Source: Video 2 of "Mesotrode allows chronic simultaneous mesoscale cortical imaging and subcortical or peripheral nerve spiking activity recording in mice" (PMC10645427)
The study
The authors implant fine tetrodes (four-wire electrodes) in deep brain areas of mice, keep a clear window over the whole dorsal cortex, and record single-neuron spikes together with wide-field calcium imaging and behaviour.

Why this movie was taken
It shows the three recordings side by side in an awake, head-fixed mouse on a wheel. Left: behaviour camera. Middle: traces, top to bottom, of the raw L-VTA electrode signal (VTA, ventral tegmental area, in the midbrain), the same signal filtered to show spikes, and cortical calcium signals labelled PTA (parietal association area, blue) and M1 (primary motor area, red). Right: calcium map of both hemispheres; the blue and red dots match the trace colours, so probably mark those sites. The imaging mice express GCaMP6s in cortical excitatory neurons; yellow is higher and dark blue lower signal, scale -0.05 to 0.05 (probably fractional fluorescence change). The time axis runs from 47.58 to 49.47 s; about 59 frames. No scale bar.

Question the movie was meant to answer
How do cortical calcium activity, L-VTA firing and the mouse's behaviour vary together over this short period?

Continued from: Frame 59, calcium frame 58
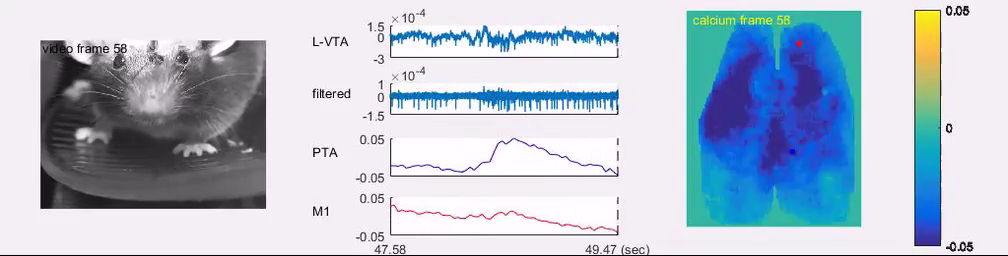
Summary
VTA neurons influence cortex through forebrain projections, and cortex can influence VTA through descending pathways. The tetrode reports spikes near its tip, while GCaMP6s reports excitatory cortical activity with a lag.

At 47.6 s, anterolateral, probably frontal motor and orofacial, cortex is active in both hemispheres while the mouse is still; this activity fades over several hundred milliseconds. At about 47.98 s the mouse starts whisking, the wheel and forepaws shift slightly, and snout and chin movement follows. Medial cortex and a paired arc then fall into a trough by about 48.2 s. Parietal and posteromedial cortex next activates: its steep rise begins near 48.4 s, its paired columns are strong within about 65 ms, and PTA peaks near 48.6 s. Anterolateral cortex stays below baseline.

The filtered L-VTA baseline is thicker from about 48.33 to 48.6 s; full-size spikes become frequent from about 48.48 s and remain so. The parietal signal returns to near baseline by about 49.1 s, as calcium clearance probably outpaces entry. Anterolateral cortex sinks further, and a widespread low ends the movie. A map-wide swing of about 11 per second, probably the heartbeat, rides on everything, and slower blood-volume changes may deepen the late lows. The forepaws stay on the wheel and whisking lasts to the end.

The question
The movie answers this partly. Behaviour changes first: whisking starts about 0.4 s before PTA's steep climb (frames 14–26) and comes with a cortical trough and sparse VTA firing, about 12 spikes per second. Cortex and L-VTA then change together once: the L-VTA baseline thickens two to three frames before the climb, and full-size firing rises from about 15 to 28 spikes per second just after the climb begins (frames 24–31). The relation then breaks down, because firing and whisking continue while PTA falls (frames 36–59). It also depends on region: M1 shows only a small bump and otherwise declines, and the early frontal event fades with neither movement nor a VTA burst. In other mice, stimulating a similar parietal region evokes whisking (PMC5798595), but here whisking came first, so this activation did not start the bout; it may modulate it, or reflect feedback or an arousal change. One event cannot establish coupling, and GCaMP6s lag plus unsorted spikes prevent any claim that VTA drives cortex.

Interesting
1. Parietal cortex activates while anterolateral cortex stays low and sinks further (frames 29–47). Another recording from the same study shows a similar split, with a facial-nerve burst around PTA's rise. This could reflect competing networks or frontal inhibition during facial movement. I am confident of the opposed signals, but not of the cause. Haemodynamic correction with a second wavelength, then silencing parietal cortex, would test it.

2. A thicker filtered baseline and a slow raw-voltage swing in L-VTA end near PTA's peak, while larger spikes continue. Extra units or a field potential might be more tightly coupled to cortex than sustained firing. Confidence is low, because muscle or motion noise could look similar in a whisking mouse, although whisking starts about 0.35 s earlier and outlasts it. Spike sorting, a reference electrode, EMG and many-event averaging would help.

3. The parietal rise first appears front-lateral to the right PTA site, about two frames before the near-mirror left zone fills in (frames 25–27). It could mark an initiation site or offset shared input. Confidence is low to moderate; callosal transfer takes only milliseconds. Faster imaging with callosal silencing across repeated events would separate these.

